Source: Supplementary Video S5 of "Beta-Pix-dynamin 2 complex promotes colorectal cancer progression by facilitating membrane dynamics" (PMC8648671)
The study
The authors work with human colorectal cancer cell lines and study βPix, an activator of the small GTPase Rac1, and Dynamin 2 (Dyn2), a large GTPase, in relation to cell membrane behaviour, migration and invasion.

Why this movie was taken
It tests what an antibody delivered into living cells does. SW480 cells expressing Dyn2-GFP (shown in greyscale; brighter means more Dyn2-GFP) were given 15 nm gold nanoparticles carrying antibody and stimulated with EGF. Left panel, AuNP-IgG: normal mouse IgG, the control. Right panel, AuNP-SH3: a monoclonal antibody against the SH3 domain of βPix, a protein-binding region. The cells sit on Matrigel-coated glass. The nanoparticles have no stated colour of their own in this movie. The paper states one image per minute for 30 min, but the clock printed in each panel (h:min:s) runs from 0 to about 53 min. Scale bar 20 µm.

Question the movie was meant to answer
How do the cell edge and the distribution of Dyn2-GFP behave over time after EGF, and do they differ between the two antibody treatments?

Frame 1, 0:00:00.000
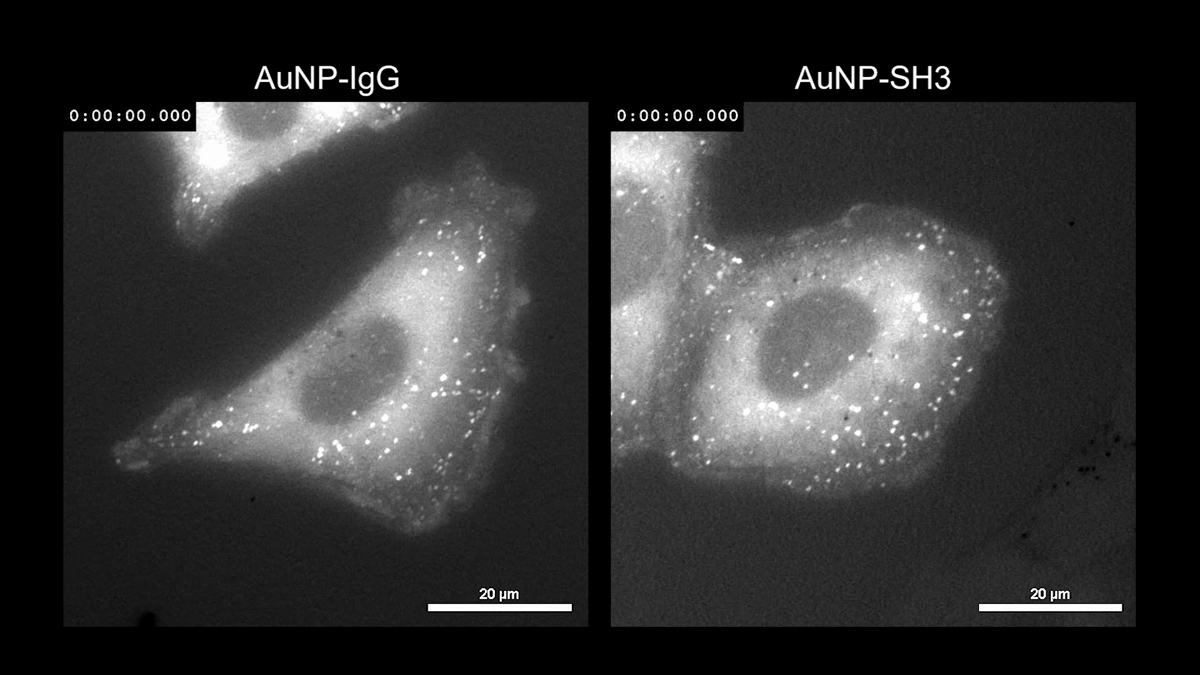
These SW480 colorectal cancer cells keep a reserve of Dynamin 2 in the cytoplasm and recruit some of it to membranes. Dyn2-GFP fills the cytoplasm as a haze, is weaker over the nucleus, and concentrates in many bright puncta. In other cells, dynamin assembles around the necks of budding vesicles, so many puncta are probably endocytic sites or vesicles; those over the nucleus probably lie on membrane above or below it.

EGF receptor signalling normally activates Rac1, partly through exchange factors such as βPix, and Rac1 drives branched actin that pushes out lamellipodia and ruffles. βPix's SH3 domain binds proline-rich partners, and Dyn2 has a proline-rich tail, so the SH3 antibody may block a link between Dyn2 and Rac1 activation. The movie asks whether that changes the edge or Dyn2's distribution; the moment of EGF addition is not marked.

At clock zero, the IgG cell already looks polarised, with a thin, scalloped lamella at one end, small protrusions along one flank and a narrow tail opposite. The SH3-antibody cell touches a neighbour and spreads a smoother, rounded margin, with puncta reaching close to its free edge. Both have plentiful puncta, and their shapes differ from the outset, so each cell must be judged against its own start.

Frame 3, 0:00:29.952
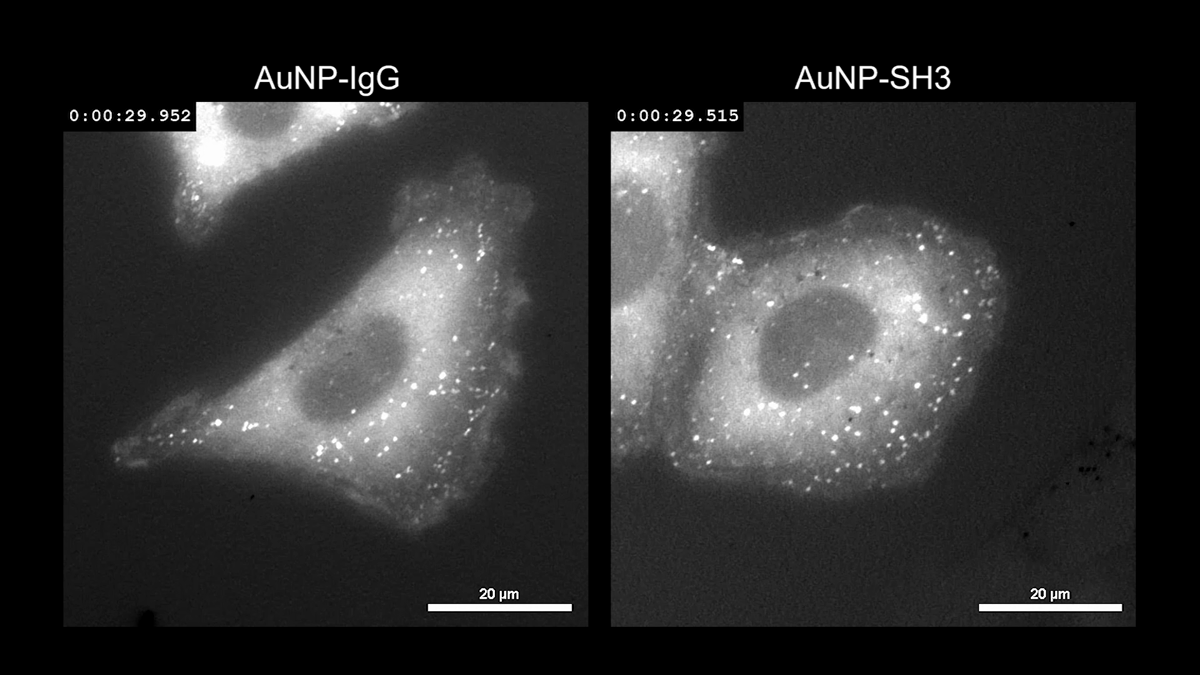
In the first half-minute both cells hold their shape, and most of their bright Dyn2 puncta stay put. In the SH3-antibody cell the same puncta can be matched over the nucleus, along its lower border and beside the neighbouring cell. In other cells, the dynamin 1 burst at a clathrin site peaks only a few seconds before scission (PMC3323523), whereas Dyn2 sits in both ordinary coated pits and larger flat clathrin plaques (PMC5511353). These bright, stationary puncta are therefore probably longer-lived structures, such as plaques, slow endosomes or sites that are reused, rather than single scission events. Two time points cannot rule out loss and replacement at the same spot. Some dimmer puncta do not match between frames, so a faster-turning population may exist, though noise or focus could explain that.

The SH3-antibody cell's upper margin carries a bright, curved ridge, probably a membrane ruffle, and the ridge lengthens along the edge within the half-minute. The antibody has therefore not abolished ruffling. The IgG cell's flank protrusions change only slightly in outline, and its end lamella shows no ridge yet.

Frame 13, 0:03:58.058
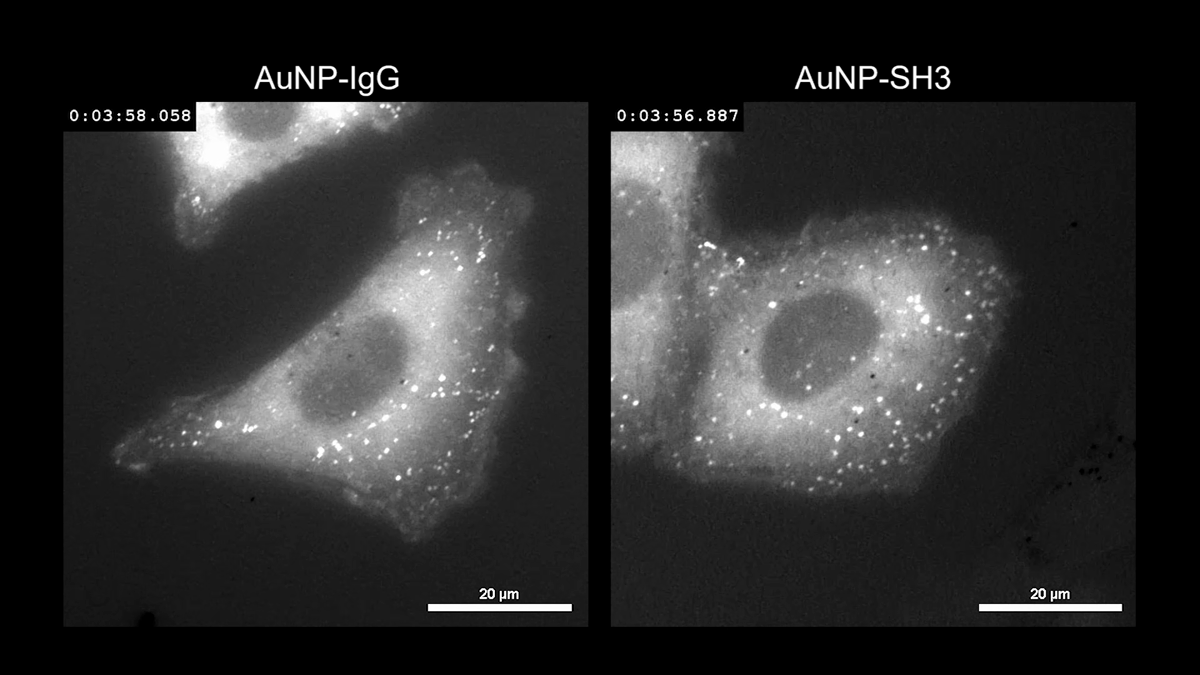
Both cells ruffle once at their free edges. In the SH3-antibody cell, the ridge on the upper margin slides back from the edge and fades by about three minutes, while the margin flattens and retreats by roughly 2 µm; a second, small projection with a bright rim then rises nearer the neighbour. The corner facing away from the neighbour pushes out a thin, pointed lamella, while the adjoining lower flank straightens and draws in slightly. Branched actin probably drives the advance and loss of adhesion or contraction the withdrawal, so the antibody has not frozen the edge; other Rac1 exchange factors or incomplete blocking could explain that. In the IgG cell, the middle lobe of the end lamella brightens along its rim from about two minutes, peaks near three and starts to fold inward, as a small ruffle would, while the flank protrusions change little. A stronger EGF response in the control is not visible.

In both cells, many bright Dyn2 puncta keep their positions through the interval, including those at the cell contact and below the nucleus in the SH3-antibody cell. This strengthens the case for long-lived or reused sites. The puncta over its nucleus dim, which could reflect Dyn2 loss or a focus shift.

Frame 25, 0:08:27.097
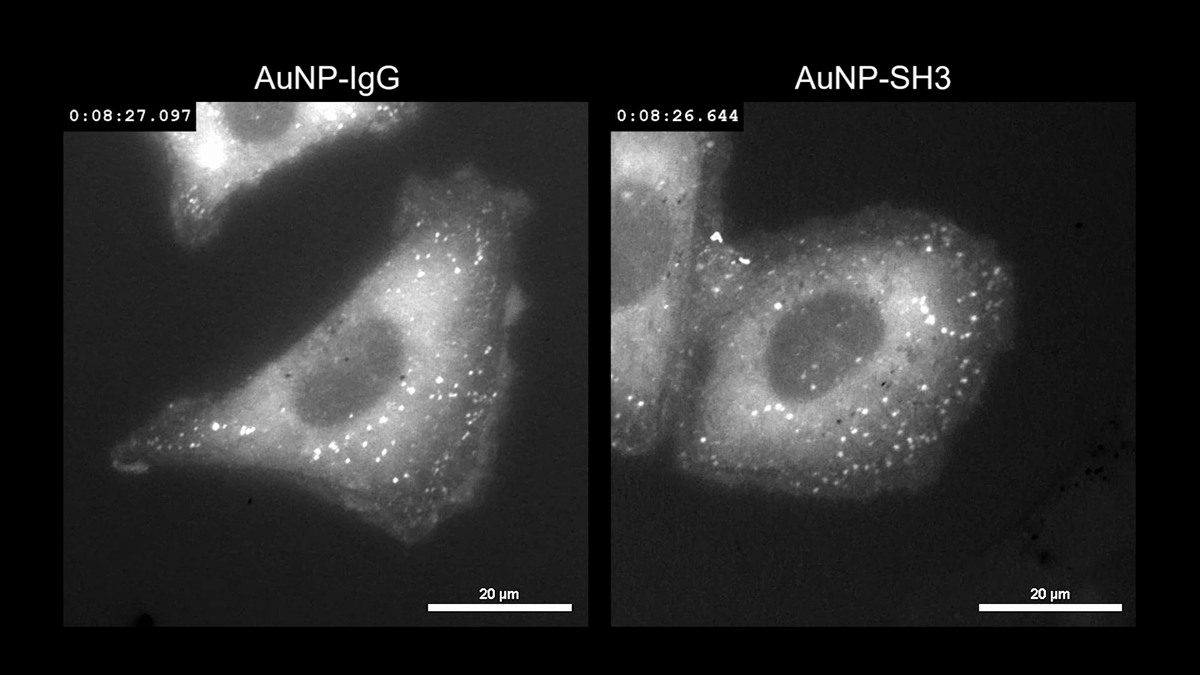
The SH3-antibody cell keeps remodelling its edge by redistributing protrusion rather than growing steadily in one direction. The bright-rimmed projection near the contact folds back and is gone by about six minutes, and a low, thin lamella then bulges from the middle of the upper edge. The thin point on the side away from its neighbour blunts into a broader margin, and the lower flank spreads a thin fringe. Local actin assembly and withdrawal probably alternate here, so the antibody leaves considerable edge motility.

In the IgG cell, the ridge on the end lamella's middle lobe moves inward as a thin line and fades by about seven minutes, completing a small ruffle. One flank protrusion persists and becomes more triangular while its neighbour flattens.

At the cell-cell contact, Dyn2 sits on two short bars. The one nearer the neighbour stretches to about 2.4 µm by five minutes, then bends into a chevron whose peak points toward the free end of the junction, without visibly breaking. The other turns from a hook back into a bar. A flexible fold or tubule carrying Dyn2 would behave this way. Elsewhere many large puncta persist in both cells. The puncta over the SH3-antibody cell's nucleus are visible again, so their earlier dimming was probably focus or fluctuation rather than lasting Dyn2 loss.

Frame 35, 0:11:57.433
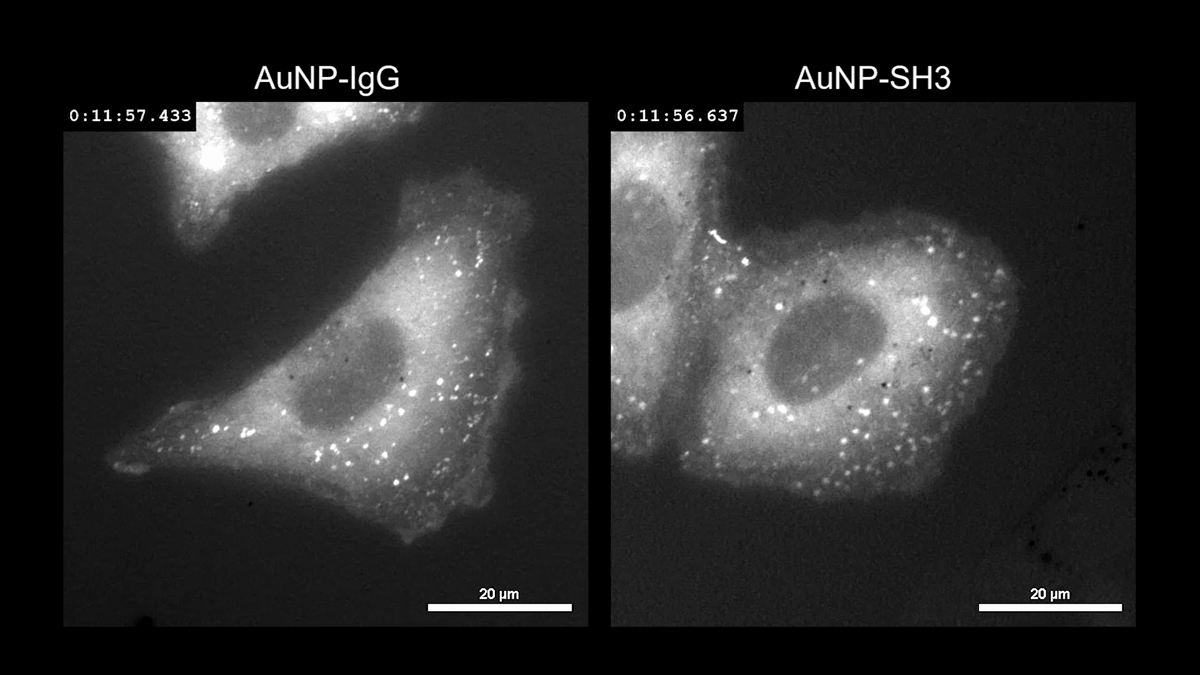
Dyn2 at the cell-cell contact is being rearranged: the chevron nearest the neighbour opens out, without visibly breaking, into a line about 3.2 µm long, while the bar beside it condenses into a compact spot. This fits Dyn2 on a tubule or fold that bends and straightens better than one isolated vesicle. A bright, elongated Dyn2 structure also appears between contact and nucleus for a single time point, within a minute. It could be a fast-moving carrier, a brief recruitment or something crossing focus, and it supports a quicker population alongside the persistent puncta.

The SH3-antibody cell keeps its thin upper lamella and slightly extends the margin facing away from its neighbour. The IgG cell is now remodelling too: its end lamella loses roughly a tenth of its Dyn2-GFP haze while the cell body loses only a few percent, so the sheet has probably thinned. Its triangular flank protrusion shrinks, a small lobe grows near the lower corner, and the tail tip loses its hooked outline as the gap beside its bright flap closes. Local protrusion and withdrawal therefore occur under both treatments, with no clear difference yet.

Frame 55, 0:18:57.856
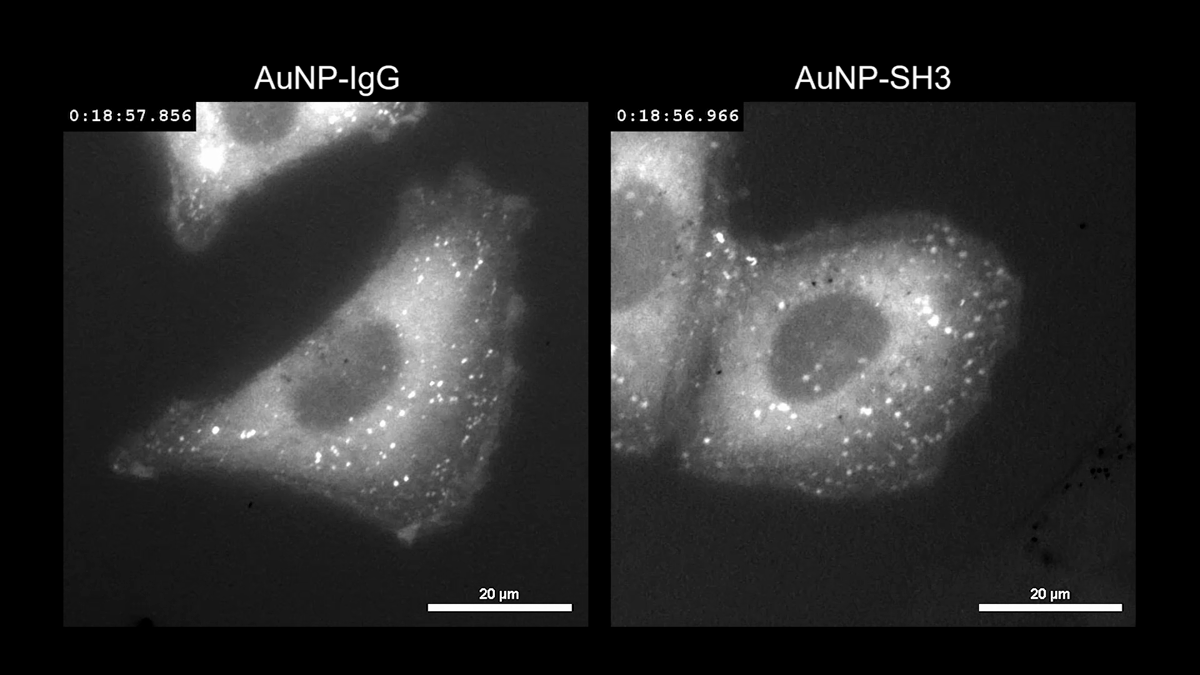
Both cells keep remodelling their edges locally without a net advance. In the IgG cell, the end lamella becomes more deeply scalloped while its Dyn2-GFP haze hardly changes, so the sheet reshapes without thinning much further. The lobe near the lower corner draws back, and the corner gathers into a small bright tip, perhaps folded membrane or a retracting adhesion site. The SH3-antibody cell narrows its upper lamella slightly, with a thin bright ridge, probably a small ruffle, lying briefly along the edge next to the contact at about 16 minutes; the side facing away from its neighbour becomes more angular. The neighbour puts out small rounded projections beside the contact.

At that contact, the Dyn2 line stretches to about 3.5 µm around 12 to 14 minutes, then shortens into a compact bar about half as long by 17 minutes, while a few fainter spots appear nearby. The compact spot beside it elongates and curls into a hook. The line does not visibly break into pieces, so gathering of a fold or tubule is more likely than scission.

Many large puncta persist in both cells. Those in the SH3-antibody cell look broader from about 13 minutes while the IgG cell's stay sharp, so its focus has probably shifted. Still no treatment difference in Dyn2 distribution or ruffling is clear.

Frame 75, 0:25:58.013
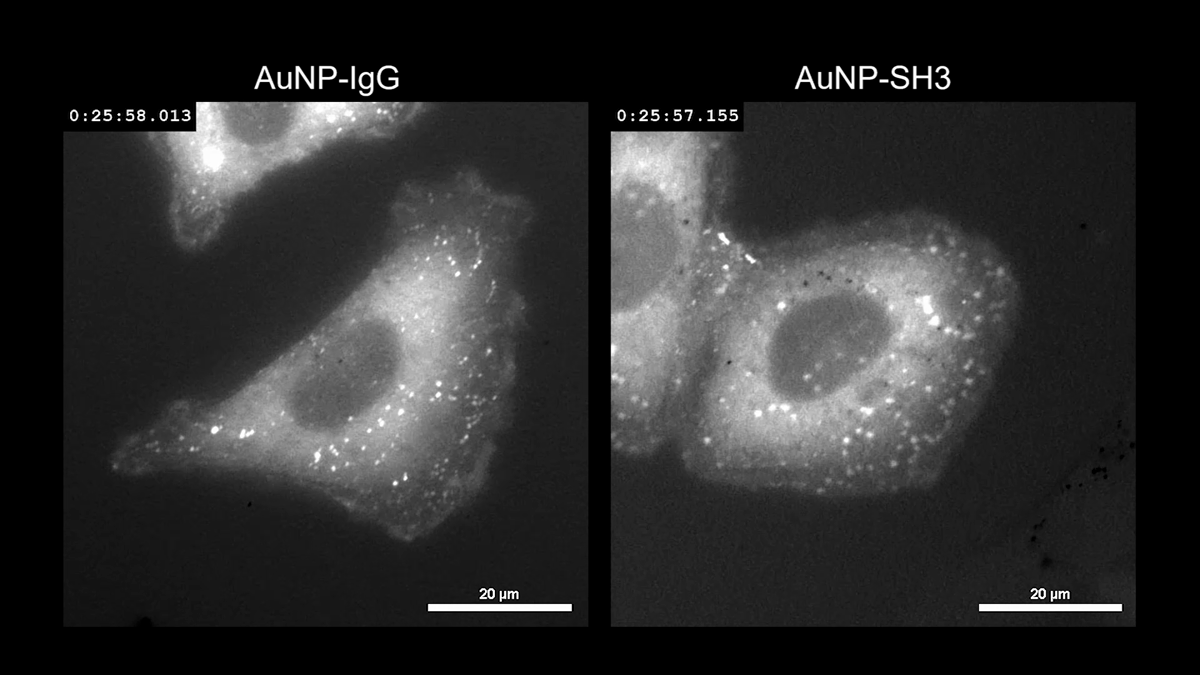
Both Dyn2 structures at the cell-cell contact lengthen along the junction's exposed margin. The compact bar nearer the neighbour extends to about 2.4 µm by 24 minutes, with a separate faint spot at its outer end. The hook beside it uncurls, condenses by about 21 minutes, then stretches again into a 2 µm bar. The same structures thus shorten and lengthen within minutes, as membrane folds or tubules pulled along an edge under tension might, with Dyn2 joining and leaving.

In the IgG cell, the bright tip at the lower corner fades by about 21 minutes and a thin, ruffled sheet replaces it. This favours folded membrane over a retracting adhesion site. The flap at the tail tip fades too, though a Dyn2 punctum at the very end remains.

The SH3-antibody cell rounds off its outer point and straightens the flank below while keeping its thin upper lamella. Dark specks line up beside its nucleus. Similar specks lie over and beside the IgG cell's nucleus, so they are not a sign of the SH3 antibody; they could be endosomes loaded with gold, which both treatments supply, though nothing identifies them.

Most large puncta persist under both treatments, and both edges remain active, so there is still no clear treatment difference.

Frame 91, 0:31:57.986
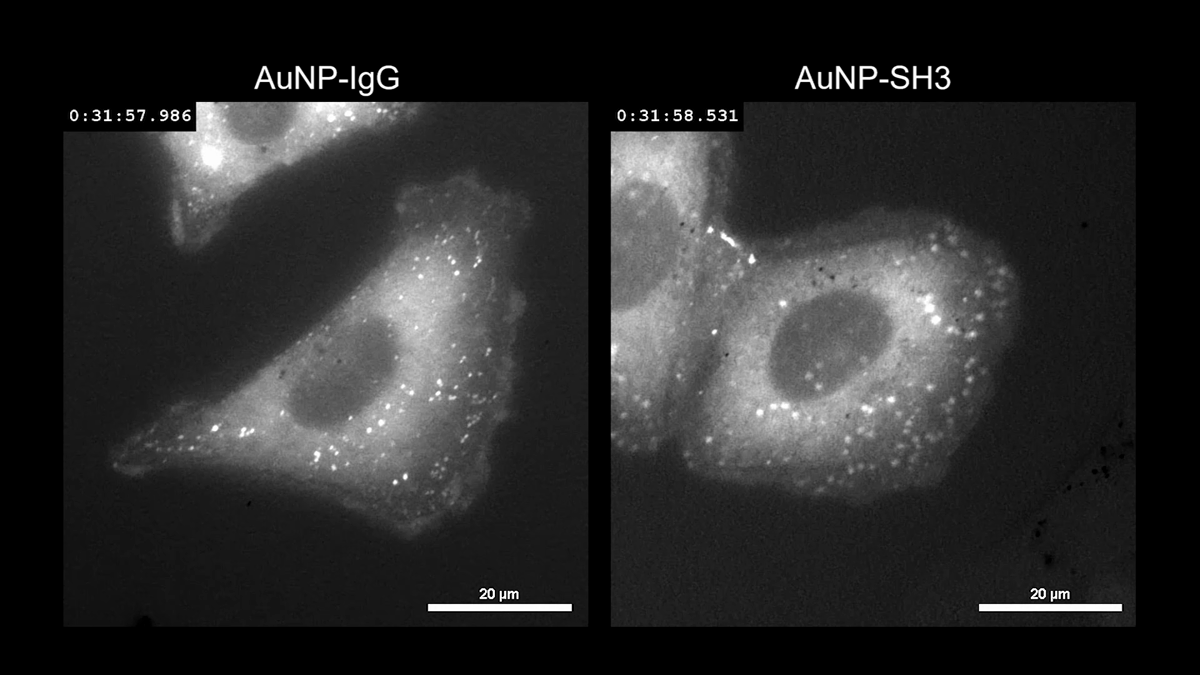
Dyn2 at the cell-cell contact keeps reorganising, with its two bars taking opposite courses. The one nearer the neighbour lengthens gradually to about 3.3 µm, with a separate spot continuing its line along the junction's exposed margin, while the other condenses within about two minutes into a compact spot and stays that way. Stretching along a taut edge would not by itself explain both. Local Dyn2 recruitment, or sites joining on a fold or tubule, is probably also involved.

The SH3-antibody cell pushes out a local bulge from the middle of its upper margin in the last minute and a thin fringe from its lower margin, so actin-driven protrusion probably still operates with the antibody present. Its large Dyn2 cluster beside the nucleus briefly strings out, then separates into distinct spots. The dark specks near that nucleus shuffle but stay close, as slow perinuclear endosomes might.

The IgG cell also stays active. From about 27 to 30 minutes its end lamella raises a thin bright ridge along one side, probably a ruffle or fold, and a small spike appears midway along the flank at about 29 minutes. Its lower corner blunts and its tail stays put. Its neighbour's rounded lobe narrows, probably by folding or withdrawing. Still no stronger edge response appears in the control, and most large puncta persist under both treatments.

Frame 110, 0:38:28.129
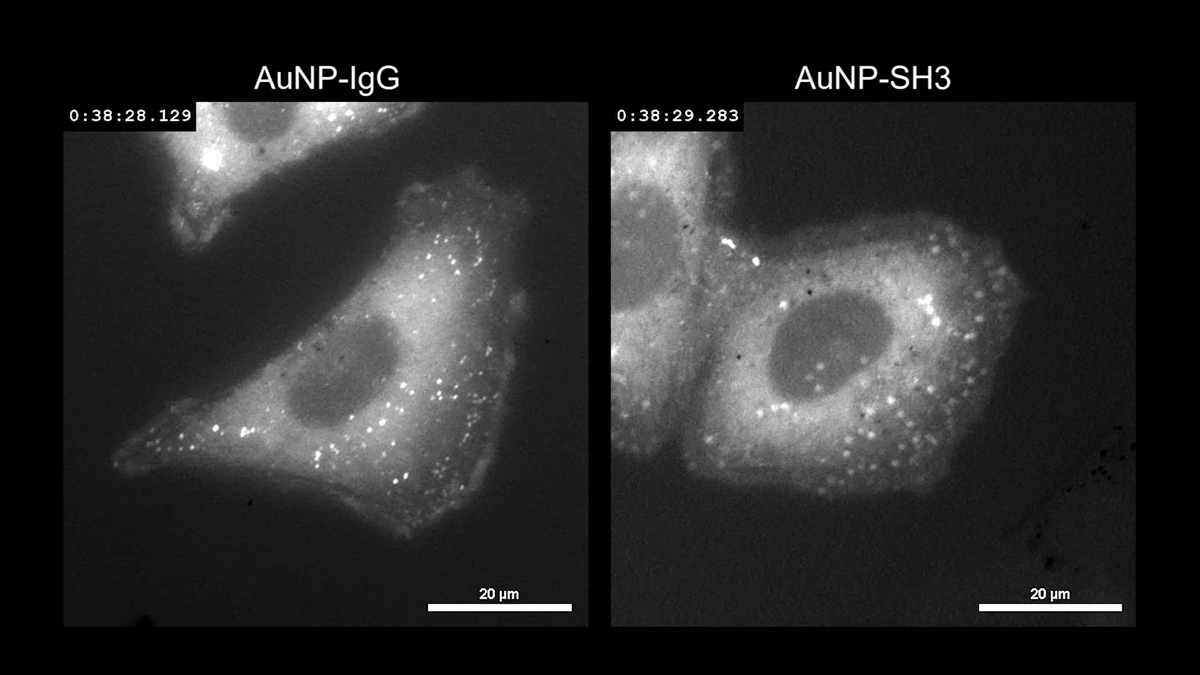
Dyn2 at the cell-cell contact now contracts: the line along the junction's exposed margin loses the spot at its neighbour-side end within about a minute, kinks, and by 38 minutes is a bar about 2.4 µm long. The structure beside it elongates and curls at 33 to 34 minutes, then condenses again. A fold or tubule that alternately stretches and gathers, with Dyn2 joining and leaving, would fit, but scission remains unshown.

In the SH3-antibody cell, the bulge on the upper margin turns into a bright ridge at about 33 to 34 minutes that moves back over the lamella at a few tenths of a micrometre per minute, as a ruffle folding rearward would. The cell also withdraws the thin fringe from its lower margin, leaving a straighter flank and sharper lower corner, and pushes out a point again on the side away from its neighbour. Protrusion and ruffling thus keep switching sites despite the antibody.

The IgG cell raises its own bright fold, at one corner of the end lamella, from about 36 to 39 minutes. Its lower corner sharpens as the flank beside it draws in, perhaps by contraction between adhesions. Its neighbour's narrowed lobe swells late into a ruffled, rim-bright tip, so the earlier narrowing was reversible folding or withdrawal.

Most large puncta persist under both treatments, and neither edge clearly outpaces the other.

